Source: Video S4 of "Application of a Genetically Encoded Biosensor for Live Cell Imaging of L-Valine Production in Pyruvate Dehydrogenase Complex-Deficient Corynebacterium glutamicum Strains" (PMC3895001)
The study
The authors put a genetically encoded amino acid sensor (Lrp-sensor) into L-valine producing strains of the bacterium C. glutamicum and film single cells in microfluidic chambers (1 µm high, 40 × 40 µm) under continuous medium flow.

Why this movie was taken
It tests the ΔaceE sensor strain (no pyruvate dehydrogenase complex, so it needs acetate to grow; carries plasmid pJC4-ilvBNCE-crimson for L-valine synthesis) with a little complex medium present. A colony starting from a single cell is supplied with minimal medium plus acetate, glucose and 0.5% BHI, then switched to glucose and 0.5% BHI without acetate to trigger production. In the related figure the switch is at 340 min; that this is the same colony is likely but not certain. Phase contrast is grey; yellow is taken to be eYFP, the sensor output, which reports internal L-valine and related amino acids. Images were taken every 15 min; no clock is visible in the frames seen. Scale bar 10 µm. The movie opens with a title card.

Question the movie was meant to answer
How do growth and sensor signal of individual cells in one colony behave before and after the medium change, and how alike are the cells?

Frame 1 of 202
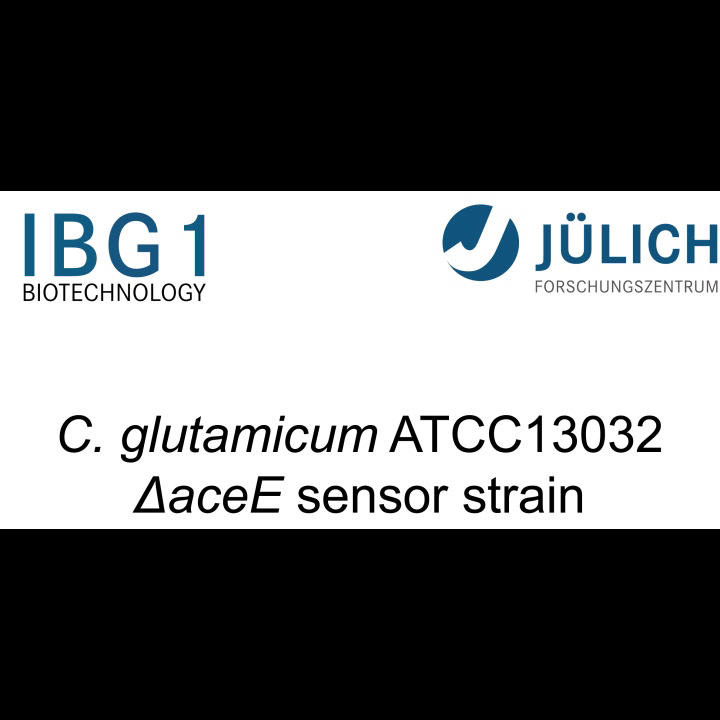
The system is a strain of *Corynebacterium glutamicum* whose cells cannot turn pyruvate into acetyl-CoA, because deleting *aceE* removes the E1 subunit of the pyruvate dehydrogenase complex. Acetate bypasses the block by being activated directly to acetyl-CoA, which feeds the TCA cycle and lipid synthesis, so the cells can grow. In such strains, other work shows that once acetate runs out growth stalls and pyruvate from glucose is diverted to L-valine, here helped by the plasmid-borne *ilvBNCE* genes. Inside each cell, the regulator Lrp binds valine, leucine, isoleucine or methionine and activates the *brnFE* promoter, which in the sensor drives eYFP. The signal therefore follows internal amino acids with a delay for expression and maturation, and growth dilutes the protein.

The experiment removes acetate from a growing colony and asks whether its cells stop growing and switch on the sensor together. The 0.5% BHI complicates this: its amino acids and peptides could activate Lrp without synthesis, and its nutrients could support some growth after the switch.

The state of the cells is not yet known, since this opening frame only names the ΔaceE sensor strain; the founder cell's growth and starting eYFP level must come from later frames.

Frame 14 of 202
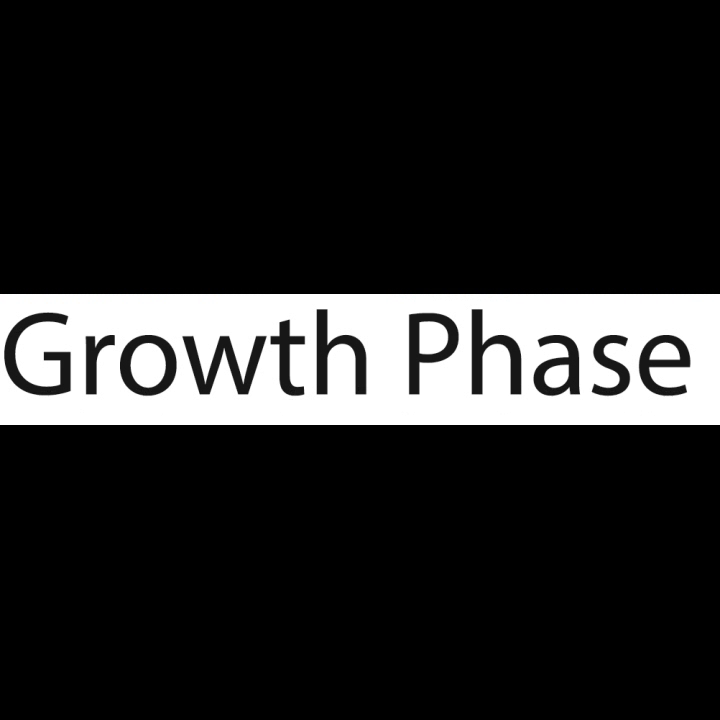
The cells are about to be shown in their growth phase, supplied with acetate, glucose and 0.5% BHI, but no cell is visible yet: this frame is only the "Growth Phase" title, so neither division nor eYFP can be judged.

The title sets a testable expectation. With acetate feeding acetyl-CoA past the missing pyruvate dehydrogenase complex, the founder cell should elongate and divide. Work on related ΔaceE strains found little valine made while acetate is present, because pyruvate is then largely spared from overflow into the *ilvBNCE* pathway, so eYFP should probably stay low, diluted further by each division. If the cells instead glow during growth, the likeliest guesses are amino acids or peptides taken up from BHI, or eYFP carried over from the preculture. Carry-over should fade as the cells divide, whereas BHI-driven activation should persist as long as BHI flows.

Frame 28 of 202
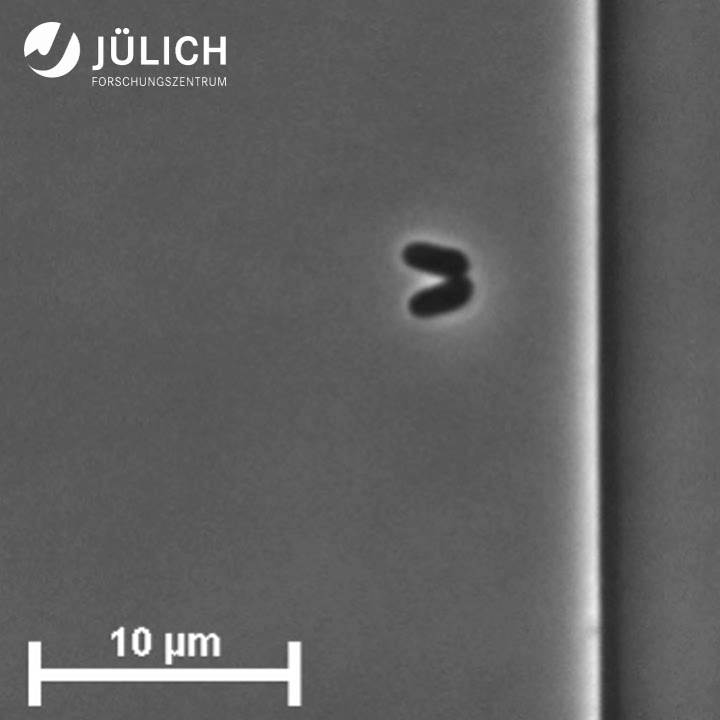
The colony is at its two-cell stage, and the pair's V shape is the typical result of snapping division. In *C. glutamicum* and its relatives, a septum first separates the daughters inside a shared outer wall; that layer then tears on one side, and the remainder acts as a hinge that swings the cells apart. Here two rods of similar length, about 2.5 µm each, still touch at one end, which are probably their new poles. The split itself was not seen, so this may be the founder's first division or a pair that was loaded already joined. Growth on acetate therefore still needs later frames showing elongation and more divisions.

Neither cell shows visible eYFP. Internal valine and related amino acids are probably too low to activate Lrp strongly, which argues against bright carry-over from the preculture and, so far, against strong induction by BHI. A weak signal below the display threshold remains possible.

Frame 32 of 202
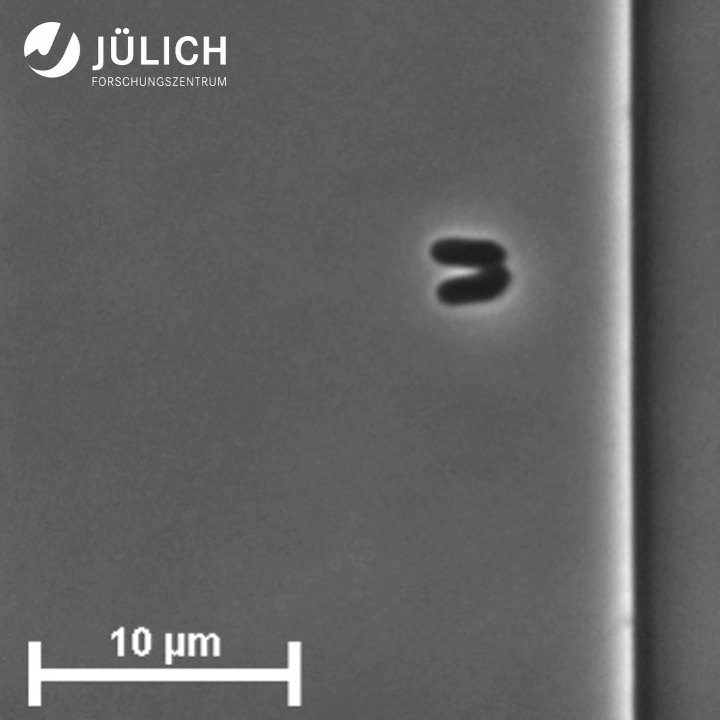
Both daughters are now elongating, the first direct sign of growth in this movie: each rod has lengthened by roughly a tenth, from about 2.6 to 2.9 µm, without a visible new septum. In *C. glutamicum*, DivIVA gathers the wall-building machinery at the poles, so new peptidoglycan and mycolate envelope are inserted at the tips. That is probably happening here, though overall length cannot show which pole grows. Acetate-derived acetyl-CoA would supply the lipids and energy, with BHI possibly contributing. The similar gain in both sisters suggests matched growth so far.

The sisters also fold closer together, their V narrowing from nearly 30° to about 15° while their ends stay in contact. Remaining outer wall acting as a hinge could draw them in, and growth at the touching poles could also rotate them. The whole pair's displacement is stage drift, since the chamber wall shifts with it.

Neither cell shows eYFP, so growth continues without detectable sensor activation.

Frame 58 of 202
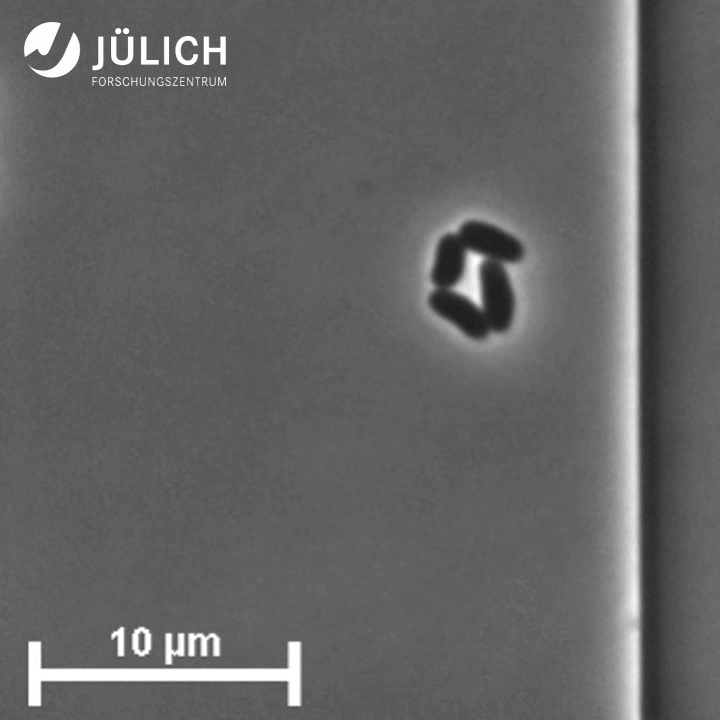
The two sisters have completed a division each, making four cells and confirming that the strain proliferates in acetate, glucose and BHI. Both rods first lengthened together, from about 2.9 to 3.6 µm. The lower one then split, and the upper one followed two images later, so their cycles are close but not identical.

Each split appears as an abrupt bend of a straight rod into a V, supporting snapping division: the shared outer wall probably tears on the side facing the sister, leaving the outer side as a hinge. Both pairs fold outward while their far ends stay near the sister's, perhaps stuck by the waxy mycolate envelope, so the cells form a ring. Its bright centre is phase halo, not eYFP.

The upper pair is unequal, about 2.1 versus 2.6 µm, so some size variation already arises at division. No cell shows eYFP after this growth, which further weakens the idea that BHI strongly activates Lrp while acetate is present.

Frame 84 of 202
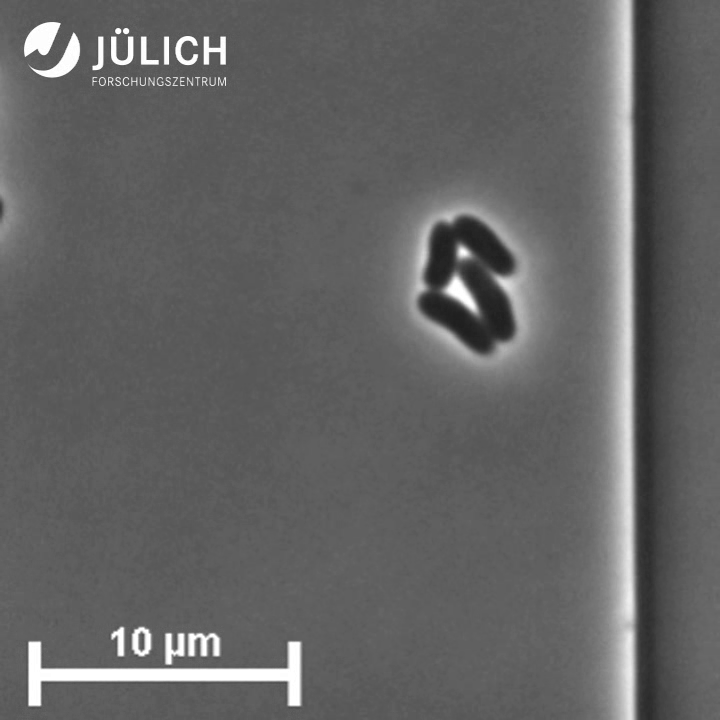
All four cells are elongating toward their next division, so the colony is still growing on acetate, glucose and BHI, but no longer evenly. Their combined area rises by roughly a quarter with no new split. The lower pair gains nearly 30% and reaches about 3.5 µm, near the length at which their mothers divided, while the upper pair gains only about 15% and reaches about 2.6 and 3.1 µm. The difference between the two sister pairs therefore widens, and the lower pair will probably divide first. The whole colony also adds area more slowly per image than the founder pair did, so growth is slowing although acetate is still supplied.

Growth also reshapes the ring. Each V narrows again, the lower one from about 45° to 20°, as the lower right cell pushes its free end into the central gap. This repeats the folding of the first pair, and probably reflects tip growth combined with adhesion or leftover hinge wall.

A rod from a neighbouring group comes into view at the far side even though drift runs the other way, so that group is probably expanding too.

No cell shows eYFP: internal valine and related amino acids apparently stay too low for visible sensor output.

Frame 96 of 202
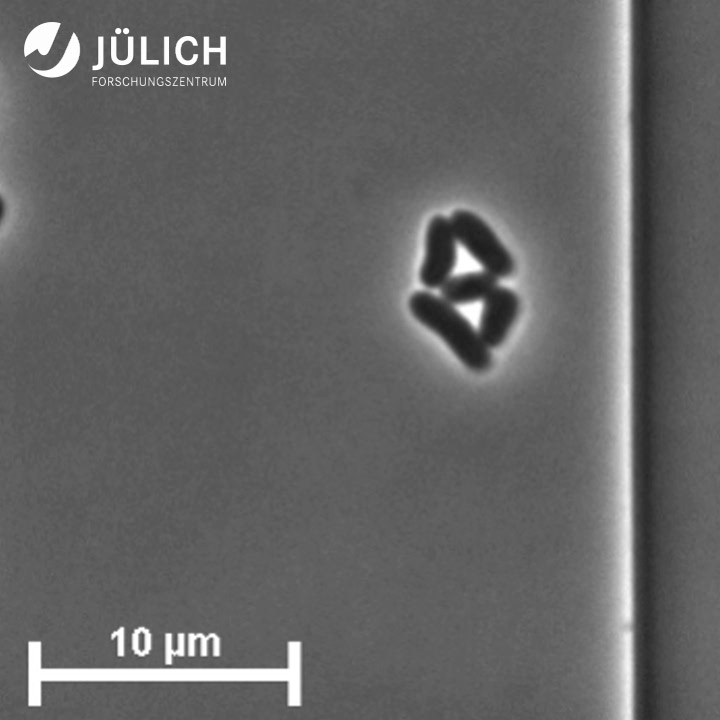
One of the lower sisters has divided, bringing the colony to five cells, but growth is now slow and very uneven although acetate is still supplied. The right-hand rod, about 3.5 µm long, becomes two daughters of roughly 2.2 µm between neighbouring images. They suddenly meet in a V of about 50°, again consistent with snapping division. The outer side probably acts as the hinge, as in the previous round, while the inner daughter swings across the ring and splits its central gap in two.

Its lower left sister keeps lengthening, from about 3.3 to 3.9 µm, without a visible split. It is now longer than its own mother was when she divided, so division timing and length already differ between sisters. Its septum may already be forming, as an internal wall need not show in phase contrast before the snap. The upper pair, in contrast, has almost stopped: after the split its area changes by at most 2%, while the lower left cell gains about 12%. Something other than acetate removal is therefore already holding some cells back, perhaps the cost of the plasmids or poor use of this medium.

No cell shows eYFP, so the slowdown begins without visible sensor activation.

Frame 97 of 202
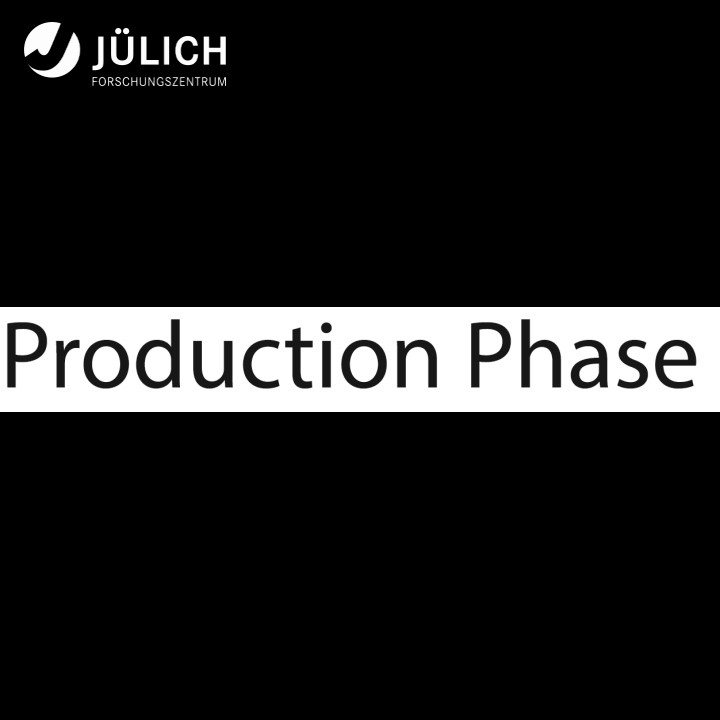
The colony of five cells, none visibly producing eYFP, is about to lose its acetate. This frame is only the "Production Phase" title, so no response can be judged yet.

Flow should clear acetate from the shallow chamber quickly, and the cells' small acetyl-CoA pool would probably run down soon after. Glucose would still yield pyruvate, which ΔaceE cells cannot pass through the complex, leaving more for acetohydroxyacid synthase (*ilvBN*) and the rest of the valine pathway. Growth, already nearly stalled in the upper pair, should fall further, with eYFP following after expression and maturation. The long undivided lower cell may still split if its septum is already committed.

BHI flows in both phases, and the cells stayed dark with it, so it cannot alone explain a later signal. Slower growth complicates this, however: cells would consume fewer amino acids and dilute eYFP less, so brightening need not mean synthesis alone. Continued division would suggest that BHI supplies what acetate did. Acetate made from pyruvate by pyruvate:quinone oxidoreductase could add some, but in glucose medium that route alone does not replace the complex (PMC4625470).

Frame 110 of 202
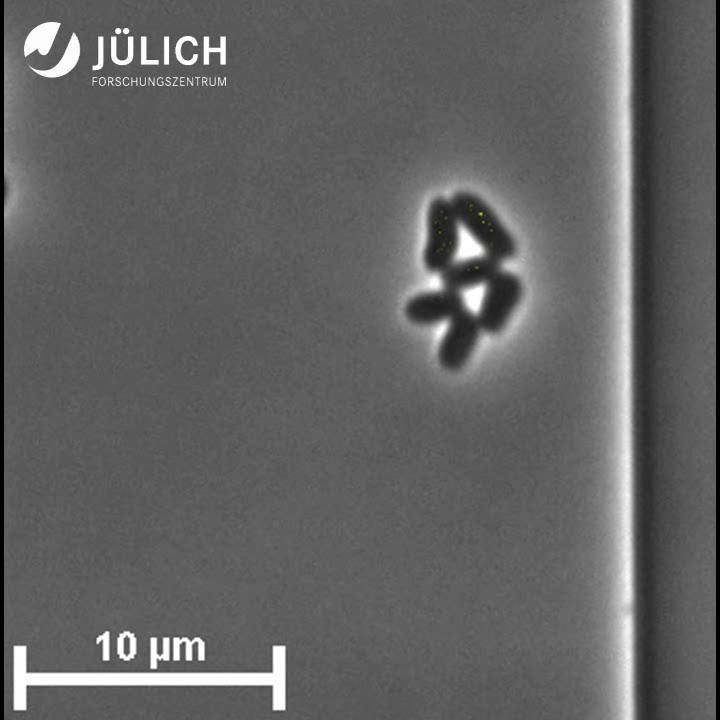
The colony has reached six cells and shows its first trace of eYFP, so its last growth-phase division and the start of the sensor response fall close together. The long lower left cell has split into daughters of about 2.0 and 2.3 µm set at a wide V. Its septum was probably committed before acetate ran out, so this division says little about growth without acetate.

Both upper sisters, about 2.8 and 3.3 µm, and the inner lower daughter now carry faint eYFP specks, while the inner cell's sister and the newest pair remain dark. eYFP is soluble, so the specks are more likely weak signal crossing the display threshold than protein clusters. Internal valine may be starting to activate Lrp as pyruvate backs up, but a changed display setting between phases could also reveal basal eYFP. The difference between sisters hints at cell-to-cell variation, though at this level it may be noise; a real response should strengthen.

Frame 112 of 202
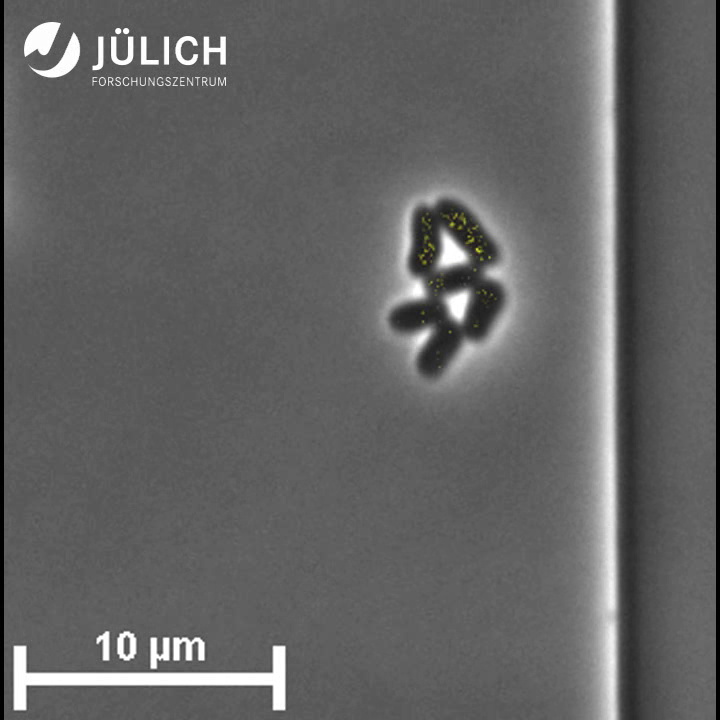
The sensor response is strengthening and spreading, so the first specks were probably the start of real eYFP accumulation. The upper sisters now carry scattered signal along most of their length. The inner lower daughter and her previously dark sister show sparser specks, and even the newest pair has a few points. A rise within the production phase argues against a one-time display change as the sole cause. Lrp is probably activating *brnFE*-driven eYFP as pyruvate is diverted into valine, although slower growth and retained BHI amino acids could contribute.

The response is shared but graded by lineage: the two upper cells, which had almost stopped growing before the switch and have not divided since their birth, lead the four descendants of the lower founder daughter. Division itself does not lower eYFP concentration, so slower growth dilution, or inherited differences in plasmid copy number or metabolism, are likelier guesses. No cell divides or measurably lengthens, but the interval is too short to show arrest.

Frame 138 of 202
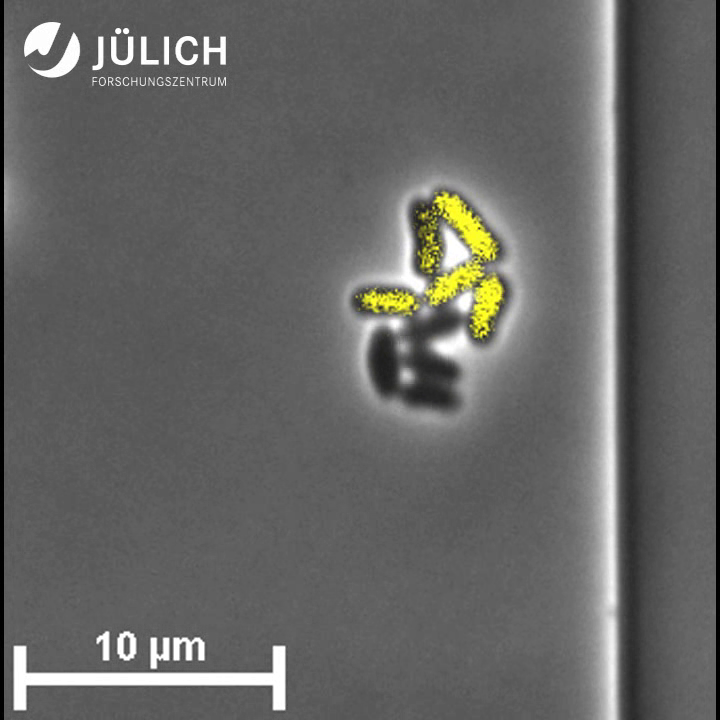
The colony has split into two states: five cells have almost stopped growing and fill with eYFP, while one lineage keeps proliferating and stays dark. The newest pair diverges within a generation. The left sister brightens without dividing, but the lower one splits into two dark daughters, and each then appears to divide again, giving about nine cells in total. Their growth pushes the glowing sister outward.

The bright cells fit the acetate-loss model: growth stalls and pyruvate probably flows into valine, activating Lrp. The dark lineage shows that BHI can probably support some cells without acetate. Growth dilution may lower its signal, but weak valine synthesis is also plausible, perhaps from loss or low copy of the *ilvBNCE* plasmid, sparing pyruvate for acetate formation. A defective sensor or a suppressor mutation remains possible.

The upper left cell now lags behind the other glowing cells, so the earlier ranking by lineage did not hold.

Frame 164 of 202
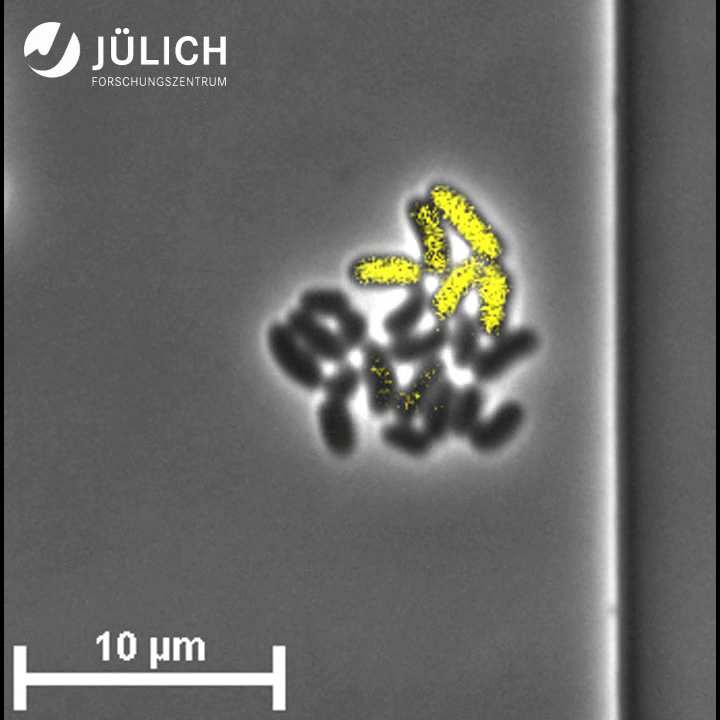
The proliferating lineage now takes over the colony: its four dark cells become about 17 through two rounds of division, while the five eYFP-filled cells neither divide nor clearly lengthen. Arrest has therefore been stable in the producers, and the upper left cell still lags in eYFP. Daughters again snap into V shapes, and their expansion lifts the glowing left cell.

If images were taken equally often in both phases, this lineage doubles three to four times faster than the colony did on acetate, about once every six to seven images. BHI simply sustaining the earlier pace would not explain that. That pace was unusually slow, however: a companion colony of this strain on acetate without BHI (Video S1) doubled its area about every seven images. The lineage may therefore have escaped whatever held its relatives back, for example through loss or low copy of the *ilvBNCE* plasmid, which would remove its burden and spare pyruvate, or a metabolic switch; a suppressor mutation remains possible. The plasmid's crimson marker, not shown here, could help decide.

Faint eYFP also appears and strengthens in a few central descendants, while cells nearer the bright ones stay dark, so glare is unlikely. A sensor defect shared by the whole lineage becomes less plausible; these cells may be slowing or accumulating amino acids, though the signal is still weak.

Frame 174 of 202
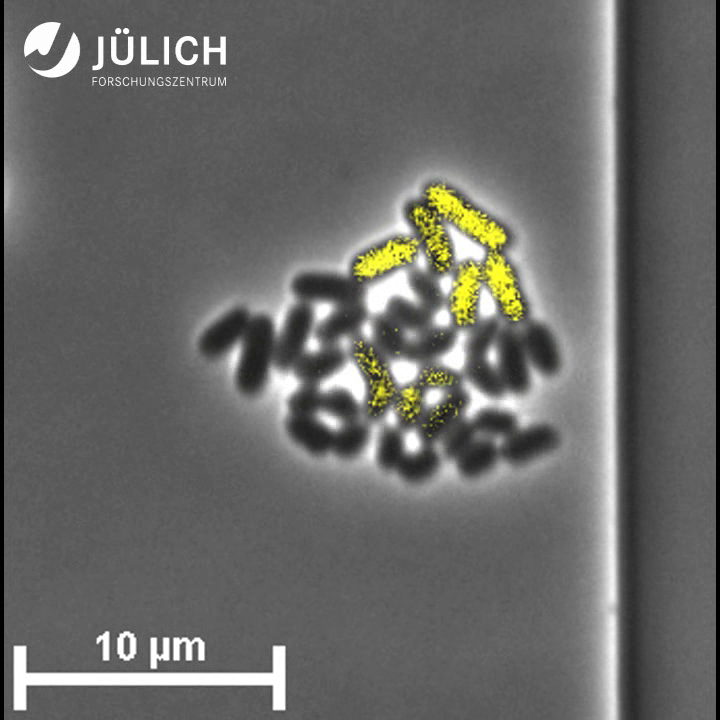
The fast lineage goes through most of another division round, from about 17 to nearly 30 cells, while the five strong producers again neither divide nor clearly lengthen. The pace shows no obvious slowdown, so this lineage's growth is more likely sustained without supplied acetate than running on a leftover reserve. Its expansion tilts the glowing left cell and swings the lower producers into a narrower V.

Within this lineage, a central cluster is becoming a second, weaker set of producers. eYFP strengthens in the cells already faintly lit and becomes clear in about four, while dividing outer cells stay dark. One of the faintly lit rods splits early in this interval, and both daughters go on brightening, so weak sensor output does not prevent division. After that the cluster shows no clear split; the left cell lengthens modestly and the others stay short, so slower growth again tends to accompany sensor output. A shared sensor defect now looks very unlikely.

Their grouping may reflect common ancestry, such as inherited plasmid copy number or metabolic state, or local conditions, such as nutrient competition or valine from neighbours. Local conditions alone explain it poorly, as adjacent cells remain nearly dark.

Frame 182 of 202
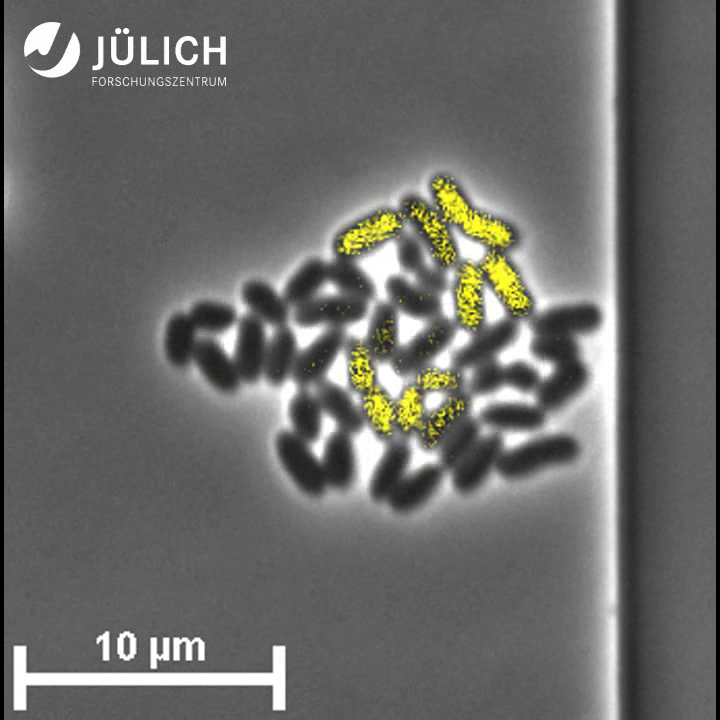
One of the second-set producers divides while full of eYFP, so sensor output in this lineage does not require complete arrest. The left cell of the central cluster lengthens, then abruptly kinks into two daughters just under 2 µm long. Both keep strong signal, as expected because division shares a soluble protein without lowering its concentration. Its neighbours also brighten, with no clear division. eYFP synthesis in this cluster therefore outpaces dilution, probably because internal valine or related amino acids are rising while growth slows. A separate central cell gains weak signal too, suggesting that the shift is spreading among the descendants, though not necessarily from cell to cell.

The outer dark cells keep dividing, taking the fast lineage from nearly 30 to about 36 cells, and the colony's edge now reaches the chamber wall. The original five producers remain undivided. The brightest one bends slightly, which could reflect pushing or a late septum, but no separation is clear.

